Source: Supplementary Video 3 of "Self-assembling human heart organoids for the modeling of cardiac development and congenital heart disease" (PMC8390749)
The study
The authors grow three-dimensional heart organoids from human pluripotent stem cells. Cell aggregates in round-bottom ultra-low attachment 96-well plates are treated with small molecules that turn Wnt signalling on, off and on again (CHIR99021, Wnt-C59, CHIR99021). The authors then examine the organoids' cells, structure and function.

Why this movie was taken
It is one of three movies (1-3) cited in the basic description of live organoids during and after differentiation. It appears to be a single-panel transmitted-light view of one organoid (large dark body) in its culture medium, with no fluorescent marker. The text links this set of movies to the longest culture time tested (8 weeks), but the age of this organoid, the cell line and the exact treatment are not stated for this file. No clock is printed, and the frame interval and real duration are not given. A white scale bar is shown at lower right, with its length not stated.

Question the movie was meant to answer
Does the organoid show any movement or change of shape during the recording, and if so, where and with what timing?

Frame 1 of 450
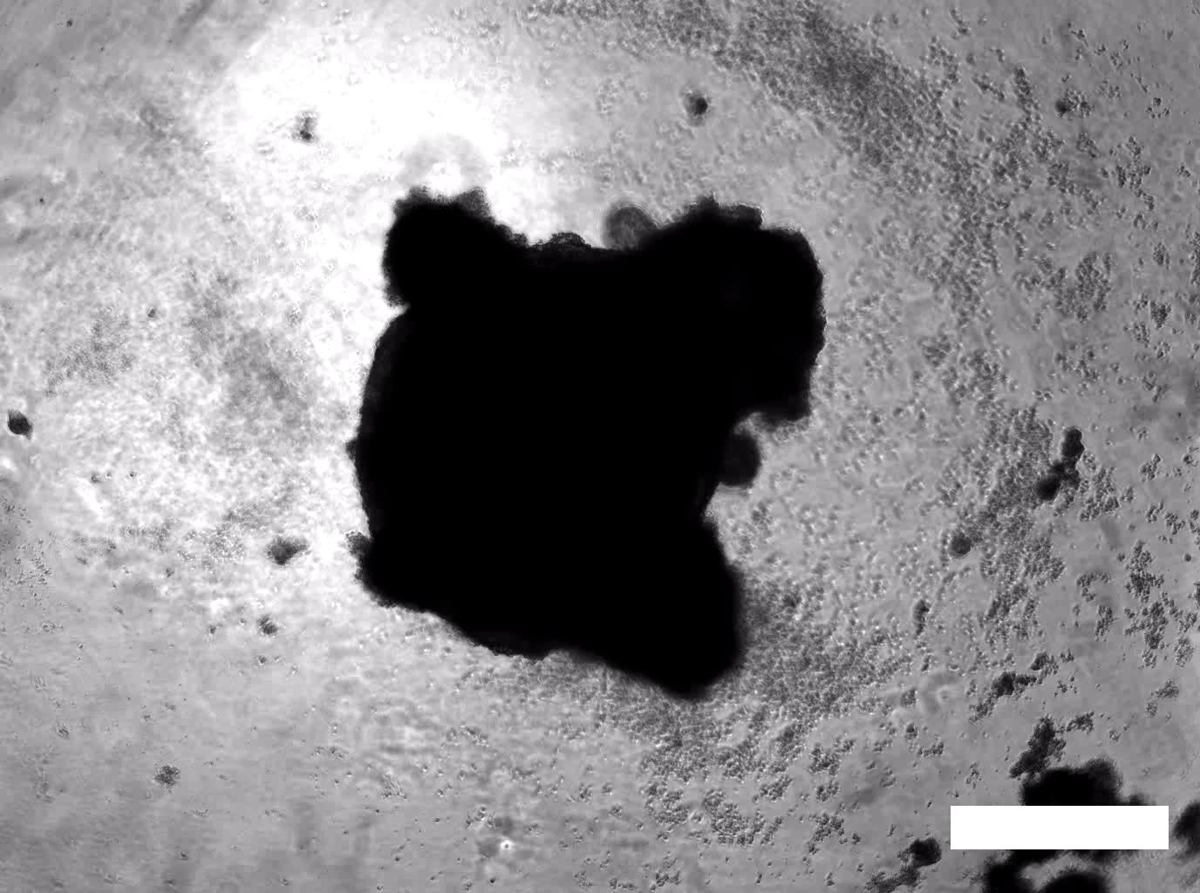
This is a heart organoid: human pluripotent stem cells steered by Wnt activation toward mesoderm, by Wnt inhibition toward cardiac fate, and by a second activation that, in the published protocol, promotes epicardial lineages. The study reports cardiomyocytes alongside epicardial, endocardial, endothelial and fibroblast-like cells, with internal chambers. In such tissue, pacemaker-like cardiomyocytes depolarise spontaneously, gap junctions pass the action potential to neighbours, and calcium entry triggers sarcoplasmic reticulum release, so sarcomeres shorten together. A beat should therefore tug the outline briefly and let it recoil, repeatedly; growth or migration would reshape it slowly and without rebound.

Here the organoid is a compact, multicellular mass so thick that almost no light passes, which hides any chambers and leaves only its margin to report movement. It has lost a simple spherical form: blunt lobes project at its corners, and small rounded, more translucent buds sit on its surface, perhaps thin-walled vesicles or outgrowths. Many small round particles and darker clumps surround it, probably shed or dying cells and debris, which is compatible with long culture but does not establish age. The fairly sharp margin suggests cohesive tissue; a single frame cannot show whether it is beating.

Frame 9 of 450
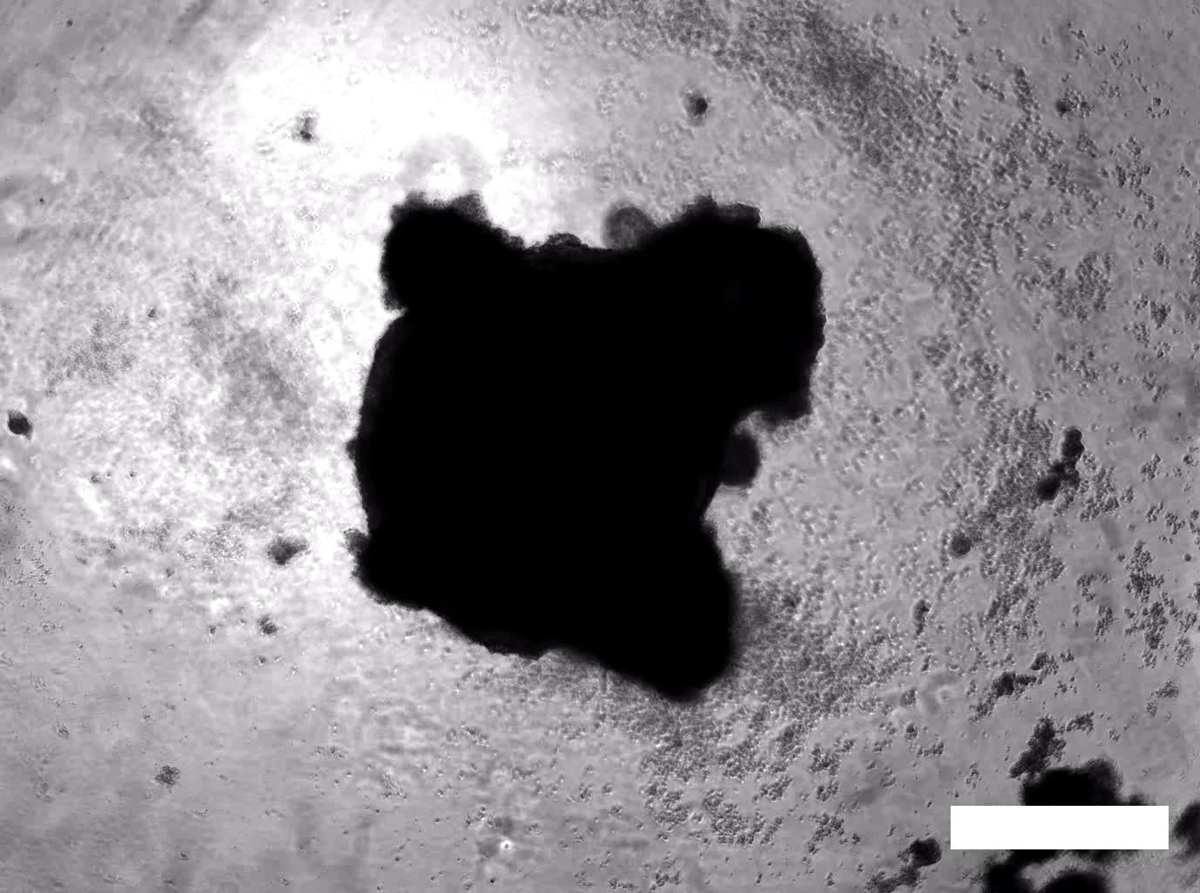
The organoid has probably begun a contraction. After staying essentially still for most of this interval, it changes shape slightly near the end: the margin of the lower-right lobe draws inward, while the tip of the upper-left lobe dips toward the main body and tilts a little outward. The buds in the right-hand notch and most of the flanks barely move, and the surrounding particles hold their positions, so the tissue itself is deforming rather than the whole view or the medium drifting.

Shortening cardiomyocytes could pull on these lobes through cell junctions and matrix, with less-loaded projections showing the tug more than the thick body. The active muscle need not lie in the lobes that move; it could be deep in the opaque mass. The late, abrupt onset favours contraction over growth or migration, but recoil and repetition have not yet been seen, so a rhythmic beat remains unproven.

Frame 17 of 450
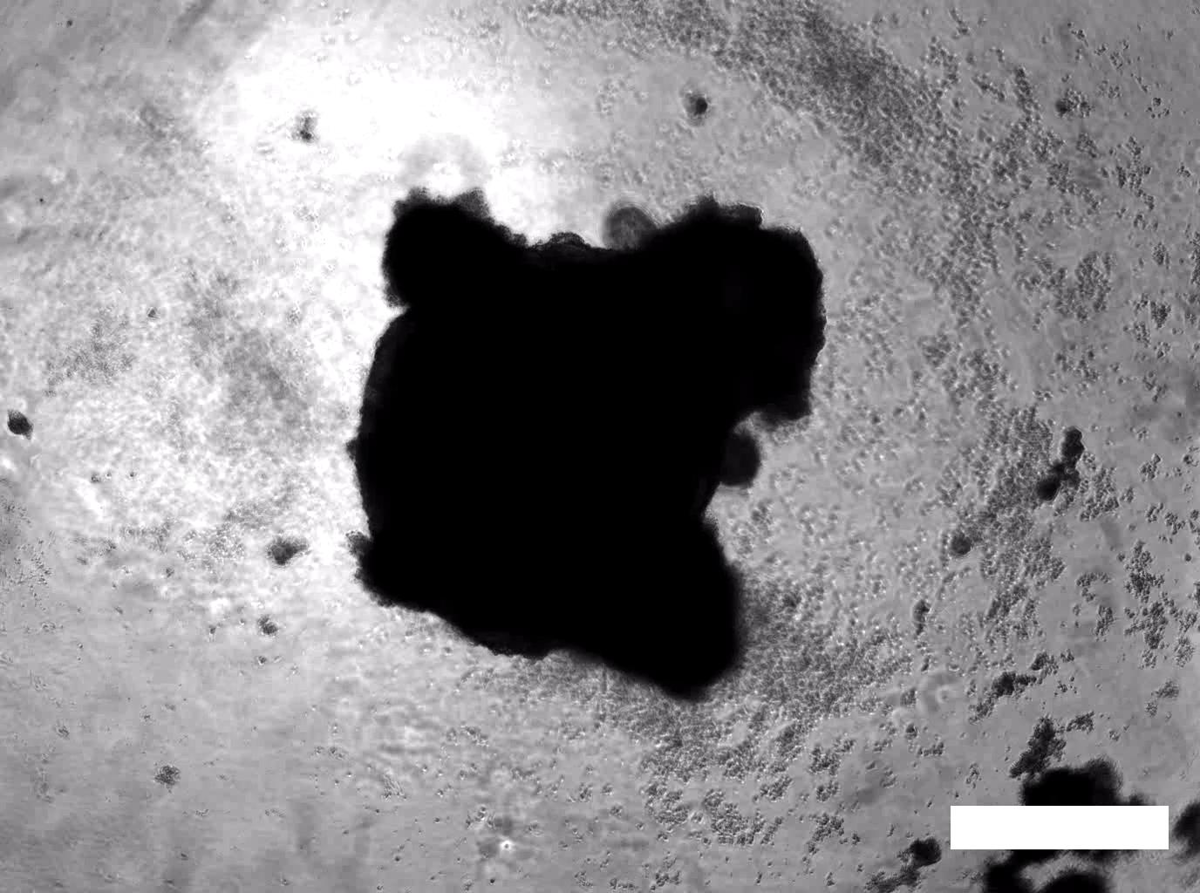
The organoid now relaxes and swings right through its resting shape, supplying the recoil missing from the last note. The lower-right lobe stays drawn in through frame 10, but by frame 12 it lies outside its resting position and the upper-left lobe has risen above its own. That second excursion is not small: the upper-left lobe climbs about 1.3% of the organoid's width above rest, farther than it had dipped. Both lobes then return, reaching rest by about frame 17. The surrounding particles stay put, so this is again movement of the organoid itself.

The quick pull and release fits one cardiomyocyte contraction: calcium is probably pumped back into the sarcoplasmic reticulum and out of the cells, cross-bridges detach, and stretched matrix and junctions restore the shape. Elastic recoil alone should stop near rest, so the large opposite swing may mean that another muscle region shortens slightly later or that the tissue rocks. Growth or migration is now unlikely, but one cycle does not yet show rhythm.

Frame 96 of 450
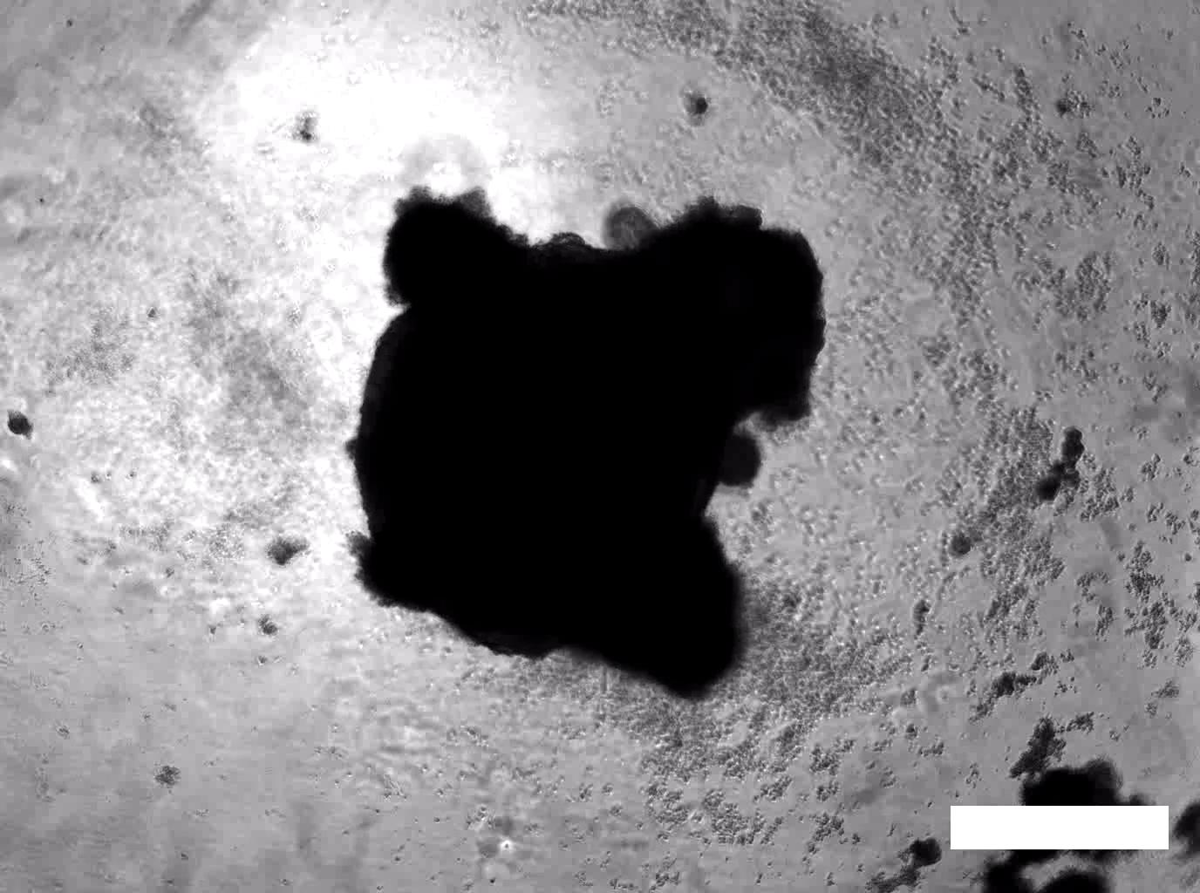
The organoid is beating repeatedly and evenly, so the first contraction was not an isolated twitch. Five more beats pass in this stretch, with the tissue most shortened at frames 26, 43, 59, 75 and 92, that is, every 16 or 17 frames. In each the lower-right lobe pulls inward while the upper-left lobe dips and leans outward; both then swing past rest the other way and return. Frame 96 catches the end of the return from the last beat, with the upper-left lobe still slightly high. The surrounding particles hold still.

Such even timing fits cardiomyocytes driven by spontaneous depolarisation, each action potential triggering calcium release and then clearance. The same lobes moving the same way each time suggests a stable arrangement of muscle and attachments, probably paced by one recurring focus, although this view shows neither voltage nor conduction.

Between beats the outline returns to its state at frame 17, with no growth or tearing; a softer lower-right margin between about frames 40 and 75 is lost image detail, not a lasting pull. The rate in seconds remains unknown.

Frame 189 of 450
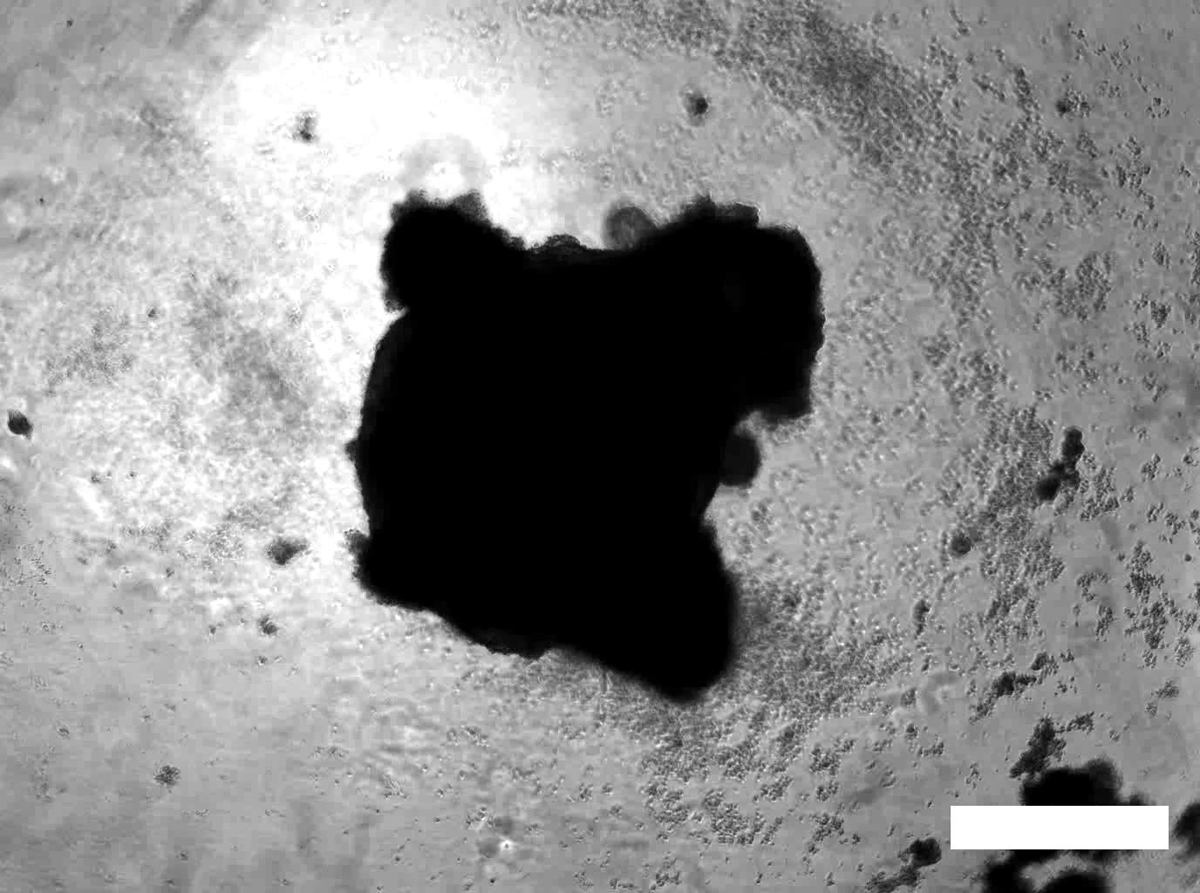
The organoid contracts six more times in this stretch and frame 189 catches it still shortened, just after the strongest pull at frame 188. The earlier beats fall near frames 107, 123, 139, 155 and 172, so the spacing stays at about 16 frames. At each one the lower-right lobe draws inward, the upper-left lobe dips and tilts outward, and the margin between the upper lobes sinks slightly. The lower-left corner is pushed outward at the same moment, while the notch bud, the middle of the left flank and the surrounding particles scarcely move. The beat near frame 107 shows only a partial dip but a full-sized swing back, so its peak probably fell between frames.

The silhouette loses about 0.5% of its area at peak shortening, as expected if muscle is pulling the mass together and not just shifting it. The lobes move in the same frame or two, so the cardiomyocytes are activated nearly together, probably by an action potential spreading through gap junctions, though no conduction wave can be resolved. The small loss of area suggests that much of the opaque mass is non-contractile or too stiff to deform.

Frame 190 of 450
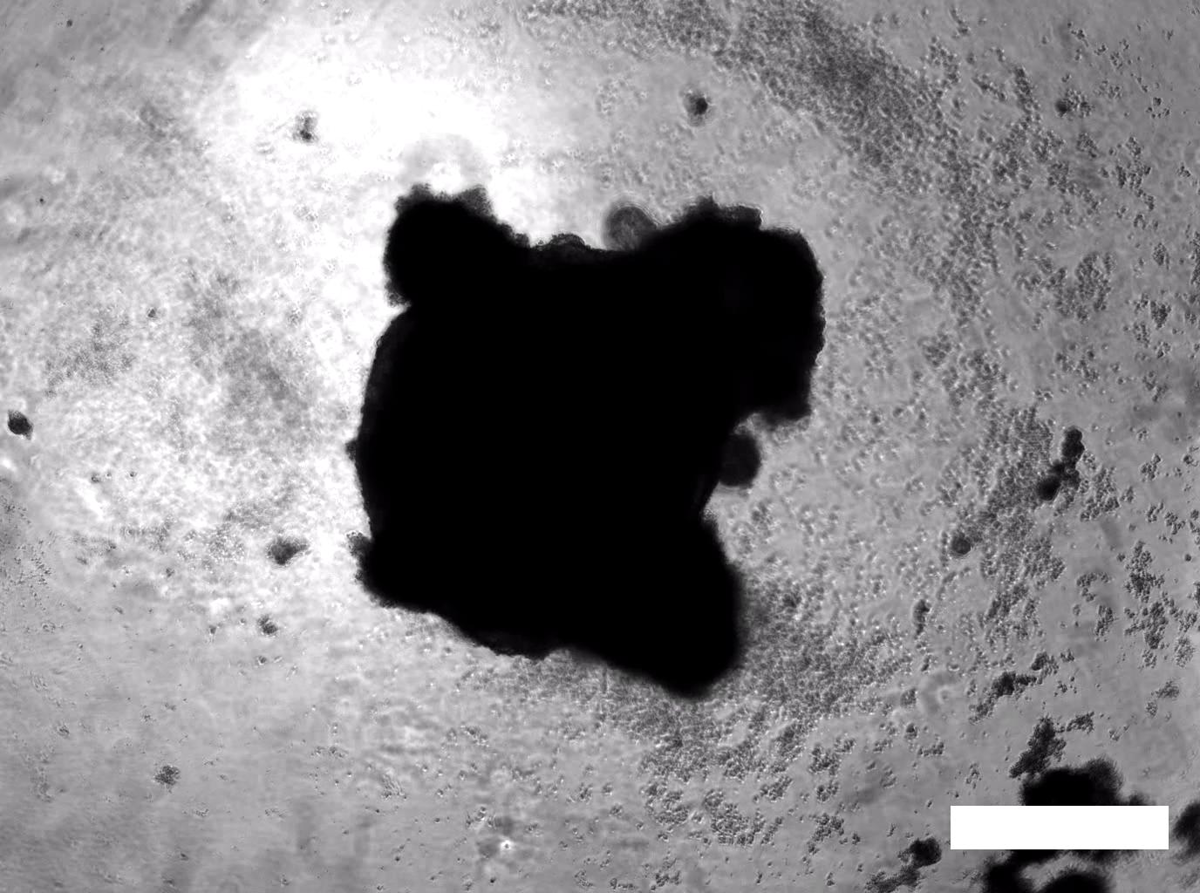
The organoid relaxes so fast that within this single frame it goes from shortened to past its resting shape. The lower-right lobe swings outward to just beyond rest, while the upper-left lobe rises through its resting level to well above it and tilts back toward the body. The notch bud, most of the left flank and the surrounding particles hold nearly still, so the tissue is again undoing its own deformation.

The cardiomyocytes therefore do not stay shortened for long: this is a twitch, not a sustained contracture. Probably calcium is falling as SERCA and sodium–calcium exchange clear it, cross-bridges detach, and elastic matrix, junctions and the sarcomeric spring titin push the lobes back. The upper-left lobe is already much farther past rest than the lower-right one, so the two ends need not be released in exact step, or they may be pulled by different muscle. One frame cannot show how far the swing will go.

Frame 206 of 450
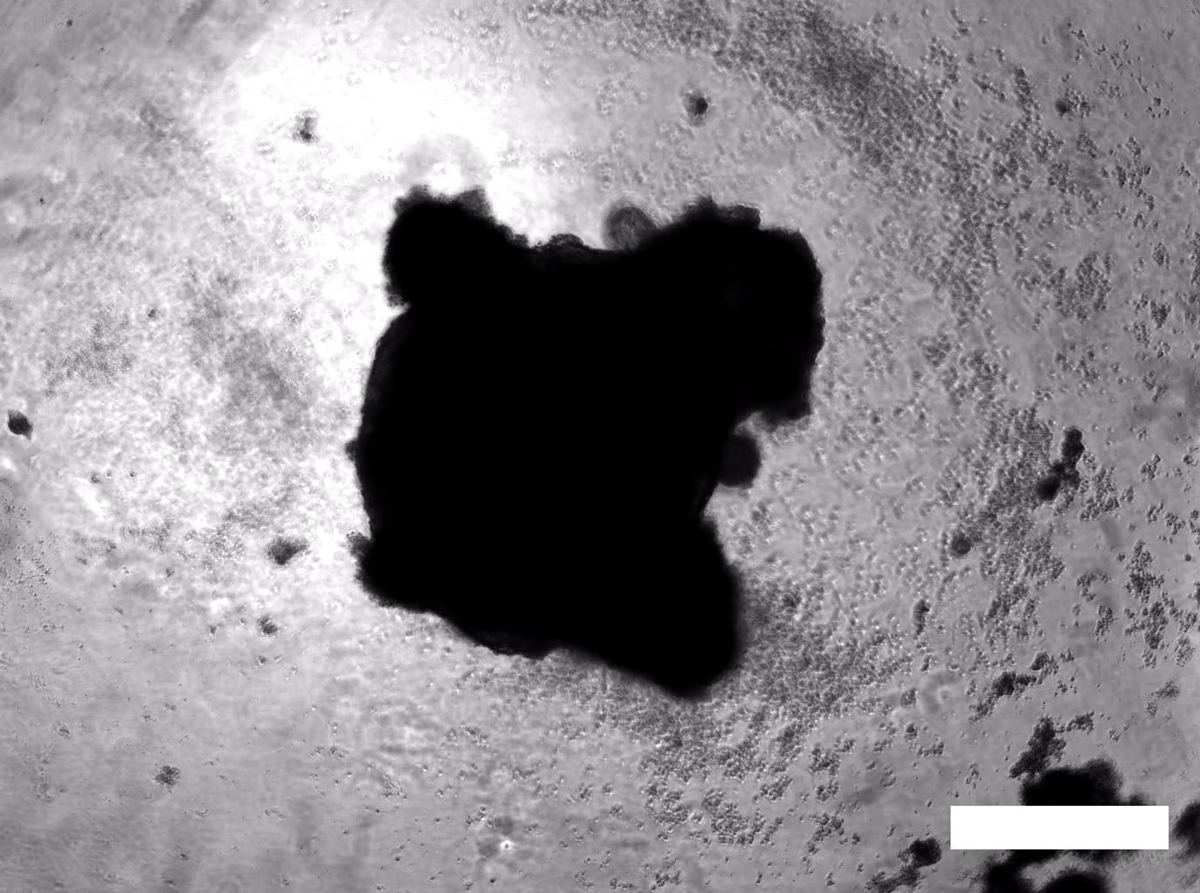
The organoid settles from one beat and fires the next within this stretch. After frame 190 the upper-left lobe keeps rising to a maximum near frame 191 and the lower-right lobe moves outward to its own near 191–192. Both are back close to rest by about frame 196, and the tissue lies still until frame 203. At frames 204 and 205 the lower-right lobe draws in and the upper-left lobe dips and leans outward again, about 16 frames after the last contraction. Frame 206 catches the release: the upper-left lobe is already above rest while the lower-right lobe has only just reached its resting position.

The working cardiomyocytes have probably returned calcium to their stores and recovered excitability during the still phase, while pacemaker-like cells depolarised toward threshold. That phase lasts roughly half the cycle. The upper-left lobe again passes rest ahead of the lower-right lobe, which fits a short, repeatable delay between regions, electrical or mechanical. Stillness shows only mechanical rest, since voltage and calcium are not reported here.

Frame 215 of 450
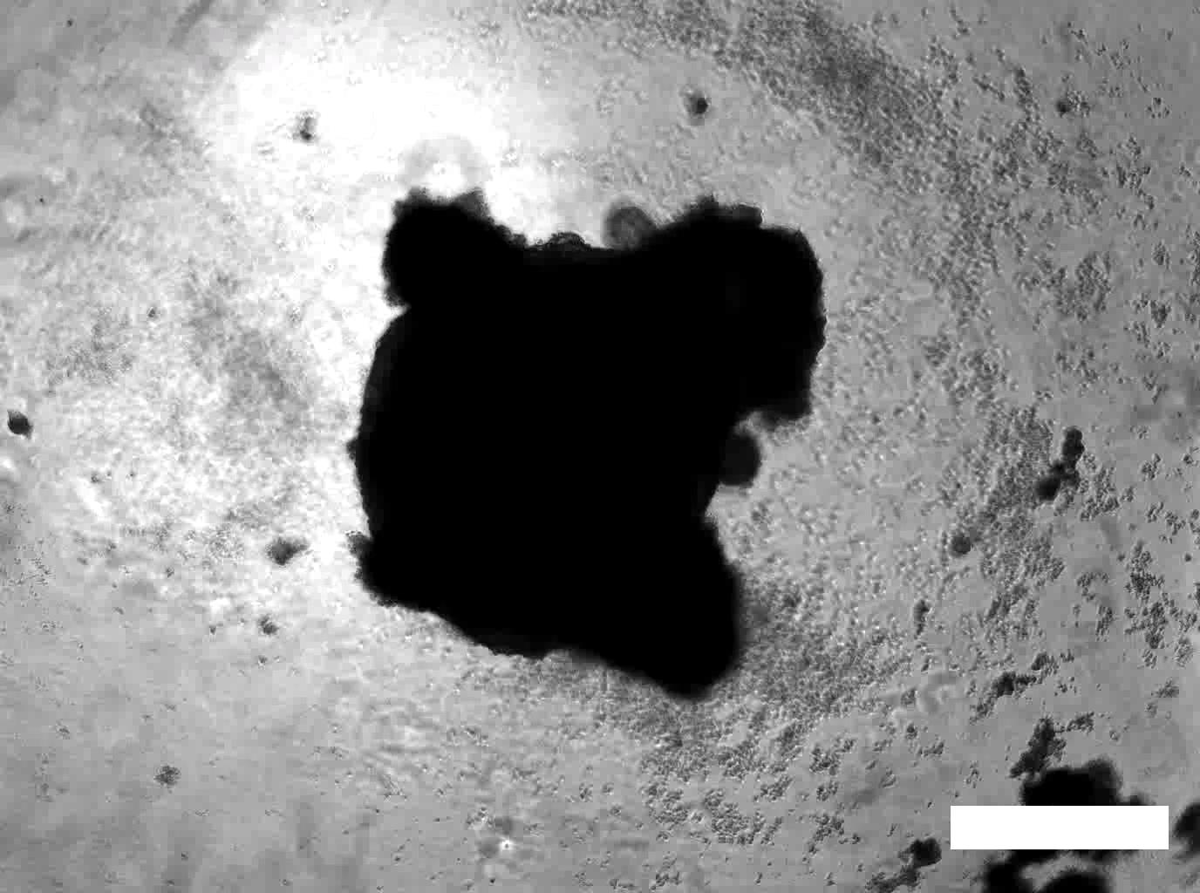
The organoid completes its swing past rest and then lies still, with no new contraction between frames 206 and 215. The upper-left lobe rises to its highest point at frames 207 and 208, and the lower-right lobe reaches its outermost at about the same time. Both return over the next three frames and from about frame 211 hold their resting positions with the rest of the outline.

The shortening took about two frames, the opposite swing and return about five or six, and the remainder of the cycle is mechanically quiet. In that quiet part the cardiomyocytes probably sit at low cytosolic calcium with few cross-bridges attached, waiting for pacemaker-like cells to reach threshold. The return is slower than the recoil, so it is probably governed by a different process, such as relaxation of a later-contracting region or slow deformation of matrix. A weak or local contraction deep in the opaque core could go unseen.

